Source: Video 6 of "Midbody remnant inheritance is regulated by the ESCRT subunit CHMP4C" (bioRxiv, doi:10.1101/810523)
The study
The midbody is the narrow bridge between two daughter cells at the end of division; after it is cut, a midbody remnant (MBR) can be left behind. The authors use light microscopy and scanning electron microscopy in MDCK (dog kidney epithelial) cells to study how the MBR relates to the cell surface and what the ESCRT membrane-cutting machinery does there.

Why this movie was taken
It is a live recording of one MBR in a cell expressing GFP-L-CHMP4C (an ESCRT-III subunit joined to GFP by a flexible linker) and Cherry-tubulin; no knockdown is mentioned. Left panel: GFP-L-CHMP4C green, Cherry-tubulin red; the authors use tubulin label to recognise the central core of the MBR (Flemming body). Right panel: the same GFP-L-CHMP4C signal coloured by height, green at the bottom through pale to magenta at the top. The printed clock runs from 0 to 180 s over 138 frames (about 1.3 s per frame on average; exact interval unsure). No scale bar is visible.

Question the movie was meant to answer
Where is CHMP4C within the MBR, and how do the labelled parts move, if at all, over time?

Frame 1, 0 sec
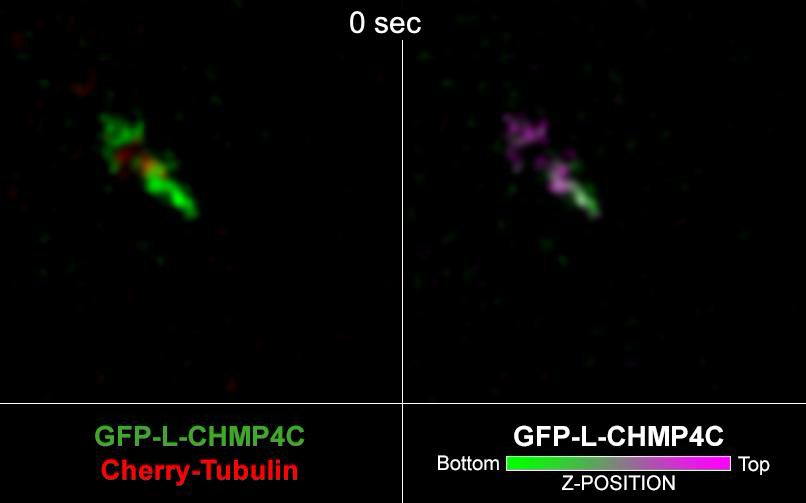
The midbody remnant is what is left of the intercellular bridge after abscission: a membrane-wrapped plug of overlapping microtubules, the Flemming body, with the former bridge arms on either side. In dividing cells generally, ESCRT-III subunits assemble on the inner face of the bridge membrane beside this core and form filaments that narrow the neck until it is cut. CHMP4C also helps time that cut, delaying it when the abscission checkpoint is active. In polarised epithelia such as MDCK, the remnant can stay on the apical surface, so the movie can test whether CHMP4C persists beside its core, and whether that pool is steady or moves.

Here the remnant already holds CHMP4C on both sides of a short tubulin core, but unequally. A broad, fainter, ragged pool lies at one end and a compact, brighter rod extends from the other, overlapping the tubulin where they meet. The height map places the fainter pool high, while the rod descends to its lowest point at its far tip, so the remnant is tilted. The low rod is probably the side facing the cell, perhaps a stalk still joined to it, but no membrane is labelled, so neither a connection nor a completed cut can be read from this frame.

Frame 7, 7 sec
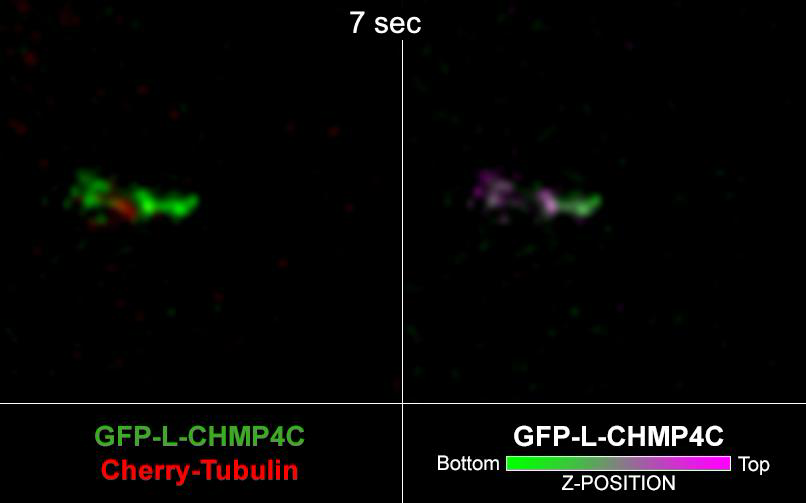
The remnant swings as one body about its low end, as expected of an object held at one point and otherwise free. The upper CHMP4C pool and tubulin core sweep through roughly 40 degrees, while the far tip of the CHMP4C rod shifts much less. Most of the turn comes within the first second; the remnant then rocks partly back before swinging again by 7 sec. This strengthens the earlier guess that the low rod faces the cell and is attached there, though a membrane stalk and adhesion to the surface would look alike.

The back-and-forth suggests thermal buffeting or fluid flow over an exposed remnant rather than steady motor-driven transport, but this interval cannot settle that. CHMP4C stays on both sides of the tubulin core throughout, so the swing relocates the whole assembly without visibly redistributing the ESCRT-III subunit. The rod's slight bend at the end hints at flexibility; changes in the upper pool's ragged outline are within frame-to-frame flicker.

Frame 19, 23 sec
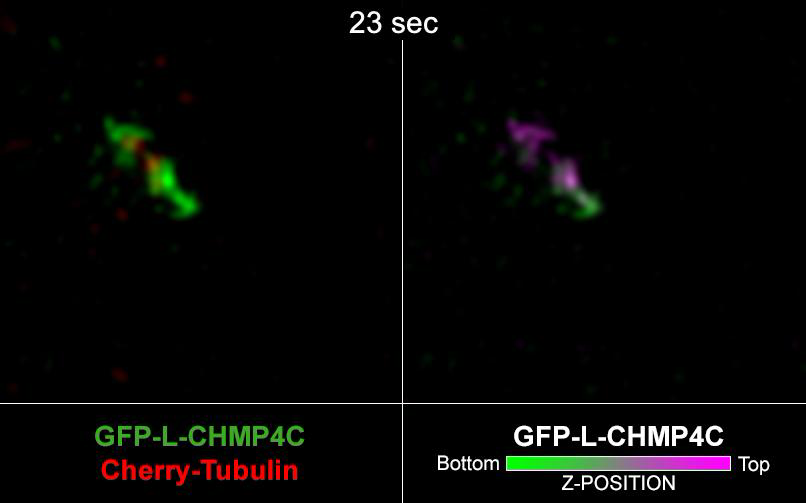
The remnant keeps rocking about its low end, and the reversals make a tethered, passively buffeted body the best reading. The upper CHMP4C pool and tubulin core swing one way, return by 13 sec, swing out again and drift back by 21 sec. They then turn roughly 40 degrees in about two seconds to the steep pose at 23 sec. The far tip of the CHMP4C rod stays nearly in place and remains the lowest part, while the opposite pool stays high, so the pivot lies at or just beyond that tip. A motor hauling the remnant, or steady flow, should give a more consistent direction; irregular fluid movement or jostling by the cell surface remains possible.

CHMP4C stays on both sides of the tubulin core throughout, with neither pool visibly lost or merged. This probably reflects an ESCRT-III assembly held in the remnant, although exchange of individual subunits would be invisible here. The core's changing outline may be tumbling, but its dim tubulin signal and motion during acquisition could also cause it.

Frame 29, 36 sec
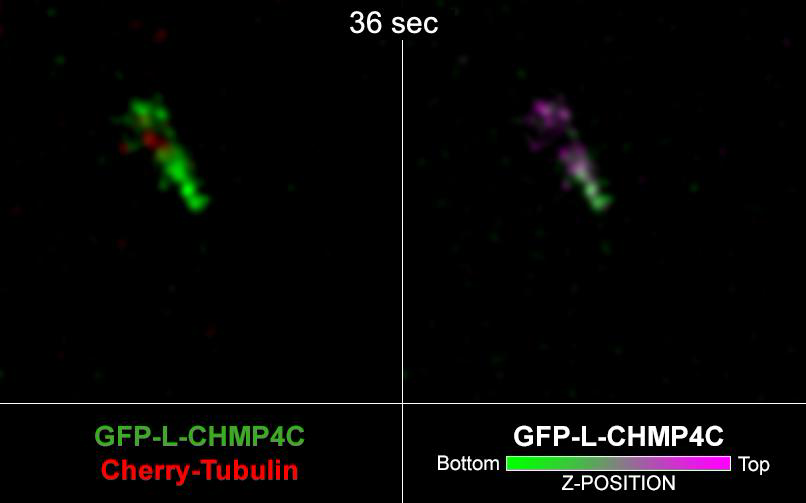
The remnant is still tethered and rocking, and it now also flexes along its length. The upper CHMP4C pool and tubulin core hold near the steep pose until 26 sec, drop about 20 degrees by 27 sec, rebound at 28 sec, lie flattest near 30 sec, partly recover, then swing back roughly 35 degrees between 34 and 36 sec. The low tip of the rod barely moves and the opposite pool stays high, so most of this motion is sideways around the same anchor.

At 34 sec the rod lies nearly flat while the core and upper pool angle away from it; at 36 sec they realign. This strengthens the earlier hint of flexibility and suggests bending beside the core, although movement during acquisition could exaggerate it.

When the core is seen clearly, as at 30 sec, the lower CHMP4C is broad next to tubulin and tapers toward the tip. In dividing cells ESCRT-III gathers as rings on both sides of the Flemming body, then forms spirals that narrow as they grow away from it (PMC7873843), so this pool may line a tapering stalk, but individual filaments are not resolved.

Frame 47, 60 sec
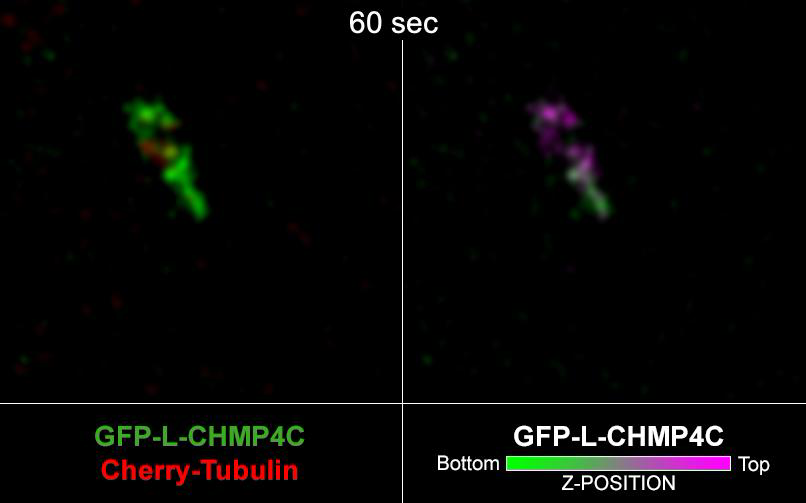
The remnant remains tethered and keeps rocking without a preferred direction, now through a wider arc. The upper CHMP4C pool and tubulin core drop toward a flatter pose by 40 sec, swing roughly 50 degrees to nearly upright at 44 sec, fall back by 48 sec, and flatten in steps to their flattest pose at 59 sec. They then snap back more than 35 degrees in about a second, close to their starting angle at 60 sec. The rod's far tip stays lowest and shifts only slightly, so a compliant attachment that leaves the remnant free to be jostled still fits better than directed transport. At 44 sec the rod hooks near this tip, suggesting that the stalk can also bend close to its anchor.

CHMP4C persists on both sides of the core despite these large swings. The lower pool's taper reappears at 40 and 48 sec, supporting a real narrowing. The upper pool looks hollow at 52 sec, as expected if CHMP4C lines the membrane around a less-labelled interior, but its patchy signal changes too much between frames to establish a ring.

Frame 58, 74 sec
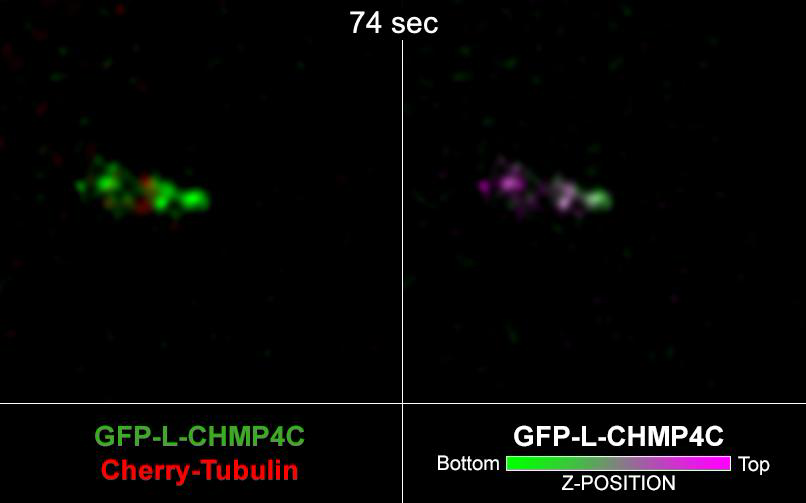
The remnant quietens, then makes its fastest swing so far, as a loosely tethered body buffeted irregularly would. From 63 to 69 sec it stays within about 20 degrees. It starts to turn by 72 sec, then sweeps to a point about 60 degrees away by 74 sec, most of it in about a second, while the low tip of the CHMP4C rod hardly moves. Its length changes little, so the whole assembly pivots rather than stretches. A sudden tug by the cell could produce one such swing, but the earlier reversals still favour passive motion.

The height difference between the ends seems to shrink around 68 to 72 sec and widen again at 74 sec, so the tether probably also lets the remnant tip up and down; the earlier "upright" and "flat" poses describe sideways angle, not height.

At 74 sec CHMP4C resolves into three parts: one pool on each side of the tubulin core, and a compact spot at the low tip, set off from the near pool by a dimmer neck. The tip also stood apart as a bead at 72 sec. The rod therefore probably joins two ESCRT-III pools, one at the near rim of the Flemming body and one farther out in the stalk. A dim neck within a continuous signal is not evidence of filament breakup.

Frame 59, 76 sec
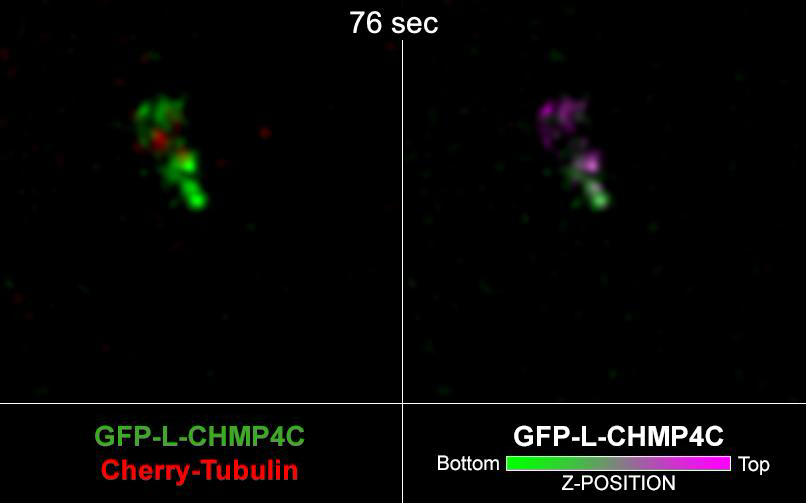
The remnant swings back almost as fast as it went out, turning about 55 to 60 degrees around its low end in two seconds and undoing most of the sweep that ended at 74 sec. The far tip of the CHMP4C rod stays almost in place and lowest, while the upper pool and tubulin core travel together through the arc. Such a quick reversal weakens the idea of a single tug by the cell. Random buffeting on a compliant tether explains it more simply, although elastic recoil of a bent stalk could help the return.

CHMP4C still flanks the core after two large swings, so the ESCRT-III pools probably belong to a mechanically coherent remnant. The lower signal is again broad beside tubulin and narrow at the tip, with a dimmer neck between them. Seeing the same two parts in such a different orientation supports a near-rim pool and a separate tip pool in the stalk. The upper pool forms a patchy arch around a dimmer interior, consistent with a membrane-lining shell, but it is too uneven to call a ring.

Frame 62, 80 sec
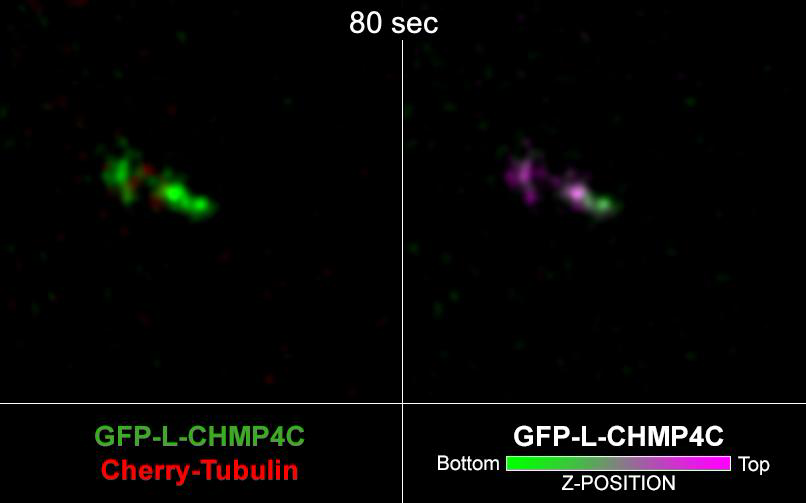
The remnant is still tethered, but now swings steadily instead of in a single jump. The upper CHMP4C pool and tubulin core turn about 45 degrees toward a flatter pose over four seconds, in similar steps, while the rod's far tip stays nearly in place and lowest. Total length changes little, so the body pivots rather than stretches. Local flow, or a bent stalk relaxing against fluid drag, could give a short one-way run like this; it does not require a motor, and a run this brief cannot exclude one.

The core is clearest at 77 and 78 sec, lying between the two flanking CHMP4C pools, which again places ESCRT-III beside the Flemming body. The upper pool goes from a beaded arch beside the core to a bar across the axis, probably one uneven shell seen from changing angles. The rod dims between its broad base and narrow tip from 76 through 80 sec, more clearly in some frames than others. Its recurrence as the remnant turns favours two neighbouring CHMP4C pools, one at the near rim and one in the stalk, over a passing pinch; membrane width there cannot be read without a membrane label.

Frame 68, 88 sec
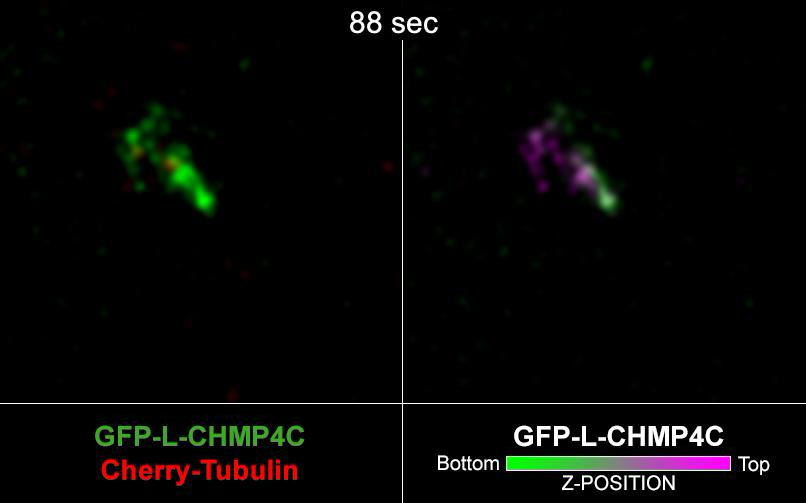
The remnant reverses twice more around its low anchor, so the steady run that ended at 80 sec was not the start of sustained transport. The upper CHMP4C pool and tubulin core swing back about 15 degrees by 81 sec, drop roughly 30 degrees within the next second, stay nearly flat until 85 sec, then swing back about 35 degrees at 86 sec and hold near that angle. The rod's tip hardly shifts, which again fits irregular buffeting on a compliant tether.

The quieter spell from 82 to 85 sec gives a clearer view of the assembly: tubulin sits between the two flanking CHMP4C pools, and the upper pool curves partly around it, as a membrane-lining cup beside the Flemming body would. The rod is again broad by the core and narrow at the tip. The dim neck between these parts is deepest at 86 sec and still visible at 88 sec, supporting a distinct tip pool beyond the near rim. Tip and body still move as one, so the neck does not show a cut.

At 88 sec one edge of the upper pool reads lower than the rest, perhaps because the remnant rolled, though movement during the height scan could do the same.

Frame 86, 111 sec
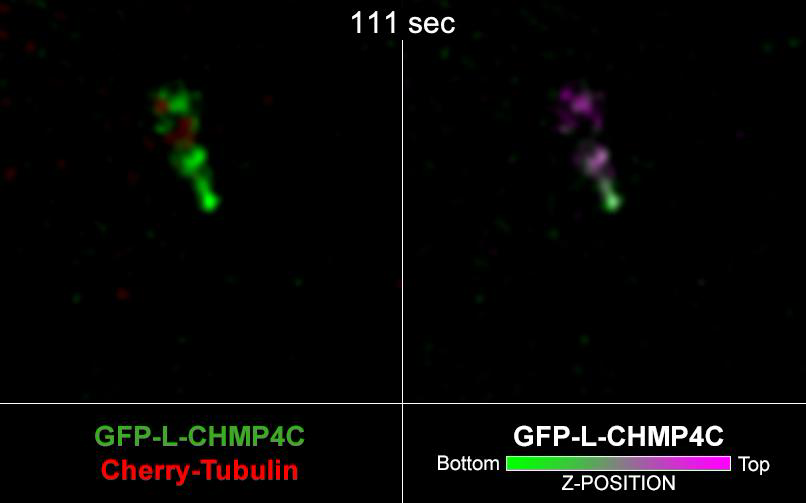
The remnant keeps pivoting around an anchor that holds while everything above it swings, as an exposed body on a flexible tether would. The upper CHMP4C pool and tubulin core drop about 20 degrees by 92 sec, rise roughly 50 by 95 sec, and fall back nearly 60 by 101 sec, their flattest pose here. They then return by 111 sec to nearly the 95 sec pose after a wavering climb with reversals of about 25 degrees. The rod's tip stays lowest and almost fixed. Around 99 sec its end lies flatter than the segment nearer the core, again suggesting that the stalk bends.

Two views sharpen the architecture. At 92 sec the upper pool forms a clear arch cupping the tubulin core, strengthening the membrane-lining shell idea. At 111 sec tubulin fills a CHMP4C-poor gap between the flanking pools, and beyond the near pool a thin, dimmer neck leads to a bright terminal knob. The knob probably marks ESCRT-III concentrated in the stalk near the attachment, apart from the pool at the rim. The wider gap and split tubulin at 107 sec do not persist, so they do not show the core breaking.

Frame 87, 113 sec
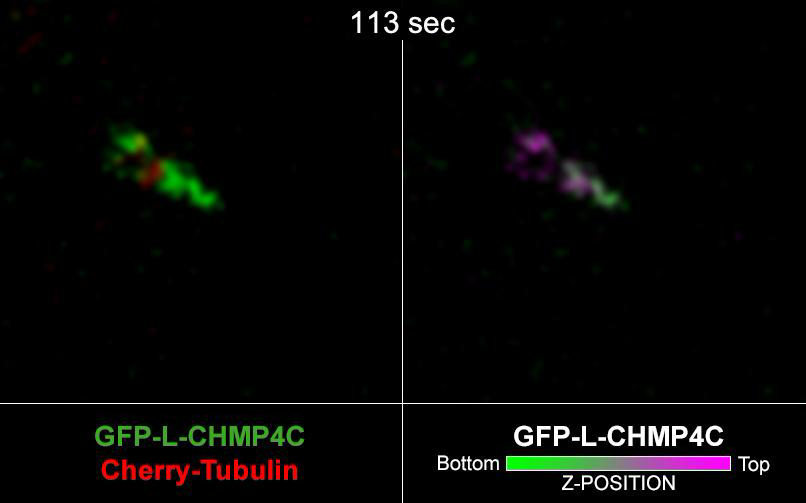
The remnant drops back about 35 degrees in two seconds, undoing much of its slow climb to 111 sec, so that climb was another excursion on the tether rather than sustained transport. The upper CHMP4C pool and tubulin core swing together while the rod's far tip shifts only slightly and stays lowest. Overall length hardly changes, again indicating pivoting rather than stretching. The thin end of the rod now kinks where it leaves the broad base, which fits a flexible stalk, although movement during acquisition could add to the kink.

Tubulin forms a short band across the axis between the two flanking CHMP4C pools, as expected for a Flemming body with ESCRT-III at both rims. The upper pool surrounds a dimmer interior almost completely, adding support for a membrane-lining shell, though it remains patchy. The terminal knob seen at 111 sec is now a blunt, kinked segment less clearly set off from the near pool. CHMP4C still fills the tip, so a changed view or bend explains this better than loss of the stalk pool.

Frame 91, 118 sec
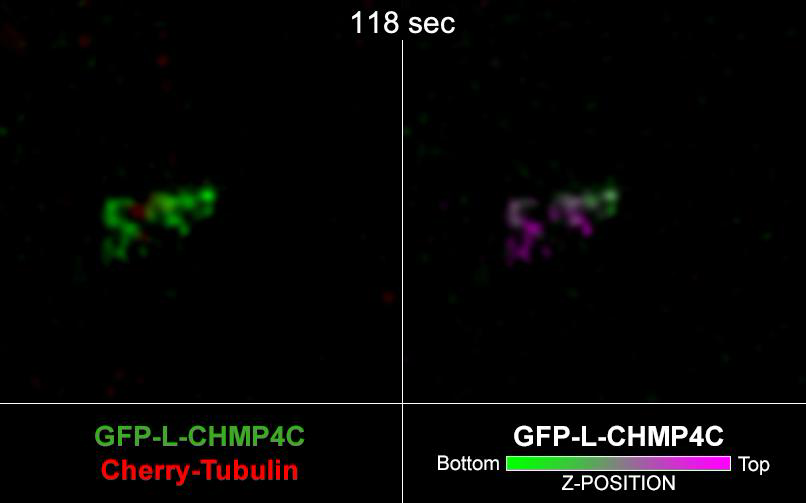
The remnant swings through the flat pose and out the other side of its anchor, so the tether leaves it free over a wide arc. The upper CHMP4C pool and tubulin core fall about 15 to 20 degrees by 115 sec, pause to 117 sec, then sweep roughly another 40 by 118 sec. The rod's tip shifts only slightly and remains the lowest part. This uneven run continues the drop from 111 sec, so a brief pull or local flow is possible, but earlier reversals still favour passive buffeting.

CHMP4C still flanks the core, but at 118 sec the lower pool looks forked and the upper one zigzags. In both pools, the parts displaced in the direction of the swing read higher, as expected if the remnant moved during the height scan. Opposite walls of a hollow, rolled sleeve could look similar, so the fork is not evidence of ESCRT-III filaments splitting. The wider gap beside the core at 117 sec closes again and does not indicate separation.

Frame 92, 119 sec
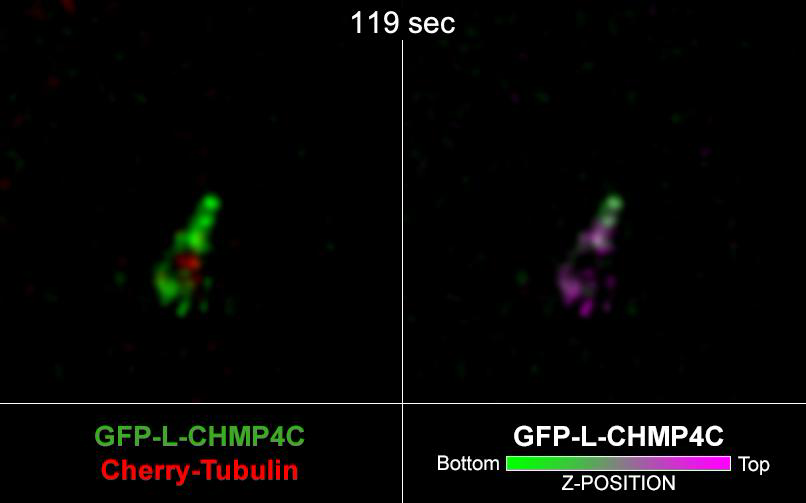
The remnant keeps going the same way, sweeping about another 45 degrees in roughly a second, so it has now turned well over 100 degrees since 111 sec. A tether that allows this must bend or swivel very easily. The CHMP4C rod's tip stays lowest and shifts only slightly, and overall length is nearly unchanged, so the attachment holds while the body pivots. This one-way run is longer than the earlier ones, which makes a local current or brief pull more plausible, but its pauses and the many previous reversals still fit irregular buffeting.

The fork in the lower CHMP4C pool is gone, leaving a single tapering rod. The remnant has moved toward where its higher-reading parts were displaced at 118 sec, which supports motion during the height scan as their cause. Tubulin now forms a compact band in the CHMP4C-poor gap, again placing ESCRT-III on both sides of the Flemming body. The upper pool's splayed fragments are too faint to show the shell breaking up.

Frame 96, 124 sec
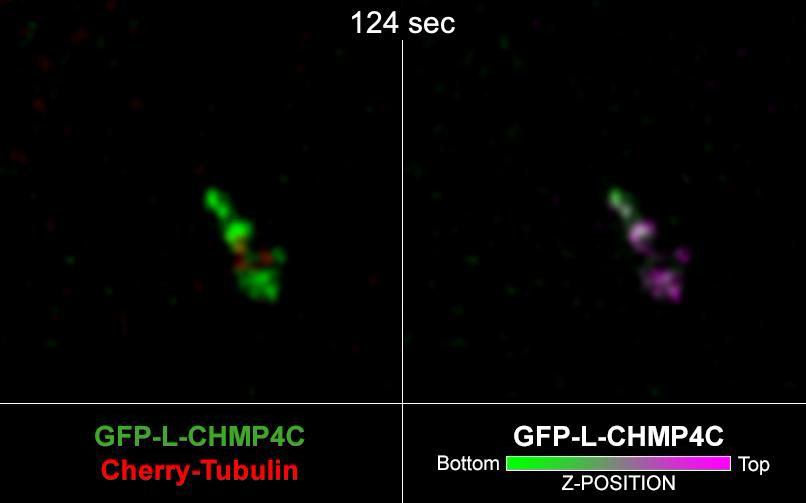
The remnant keeps turning the same way around its low anchor, by about 50 degrees, bringing the run since 111 sec to roughly half a turn. The turn is uneven: the upper CHMP4C pool and tubulin core swing about 30 degrees by 122 sec, stall or slip back slightly at 123 sec, then jump about 30 degrees by 124 sec. The low tip of the CHMP4C rod ends almost where it began. Such a long run makes local flow or a pull harder to dismiss, but the stall argues against smooth driving, and random buffeting can produce long runs. A thin, flexible stalk could allow this half circle by bending, without twisting.

The upper pool is compact again by 120 sec, so its splayed look at 119 sec was not breakup. A small CHMP4C patch then stays to one side, flanking tubulin from 122 sec, probably an arm of the shell cupping the Flemming body. Tubulin's two patches at 124 sec formed one band moments earlier, so they do not show the core splitting.

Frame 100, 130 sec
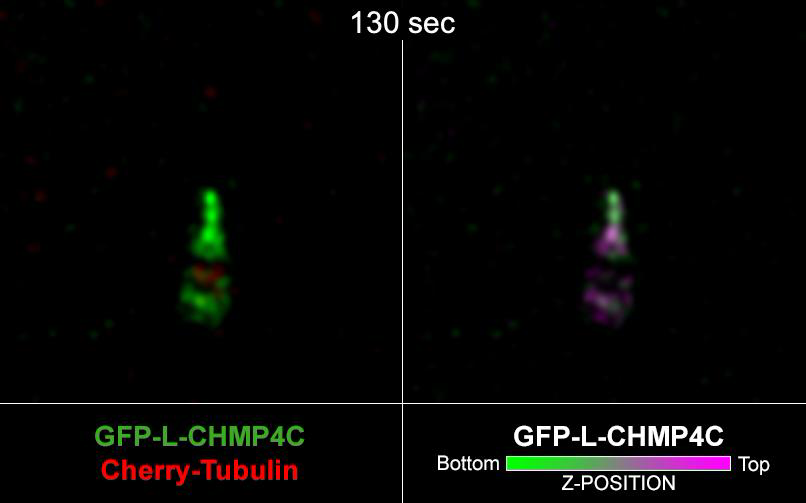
The remnant turns back, ending the half-turn that began at 111 sec and weakening the case for a sustained current or motor. The upper CHMP4C pool and tubulin core retrace about 30 to 35 degrees in six seconds, moving in modest steps all in one direction. The far tip of the CHMP4C rod stays nearly fixed and lowest, and overall length changes little. Irregular buffeting explains this return, though a stalk bent by the long swing could also be recoiling.

The current frame gives one of the clearest views of the architecture. The lower CHMP4C pool forms a nearly symmetrical cone, thin at the anchored tip and broad toward the core. Tubulin lies across the gap, and the upper pool cups its other side. This fits ESCRT-III lining the membrane on both flanks of the Flemming body and continuing into a narrow stalk. The upper pool's fragmentation and the near-absence of tubulin at 128 sec are gone by 130 sec, so neither shows disassembly.

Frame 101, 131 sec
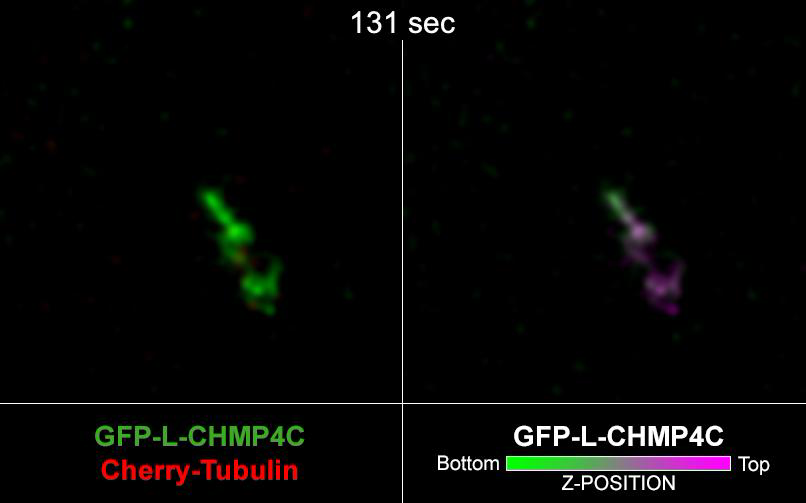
The remnant pivots about 30 degrees around its low anchor in roughly a second, as far as it had drifted back over the six seconds before 130 sec, but in the opposite direction. It therefore regains the pose of 124 sec, at the far end of the half-turn. Such a change of pace and sense fits irregular buffeting of a compliant tether better than constant pulling or steady flow, though a brief tug or gust could produce this one jump. The far tip of the CHMP4C rod stays nearly in place and lowest, and the opposite pool, now more uniformly high, swings with the core.

The neat cone of CHMP4C at 130 sec becomes a thin rod leading to a bright, off-centre bulge with a fainter base. This could be a rolled or bent sleeve, but motion during acquisition may account for much of it, so it does not show ESCRT-III redistributing. The upper pool still looks like an open cup facing the core, supporting the shell idea. Tubulin is dim but remains mainly between the pools, so its weaker band is not evidence of core loss.

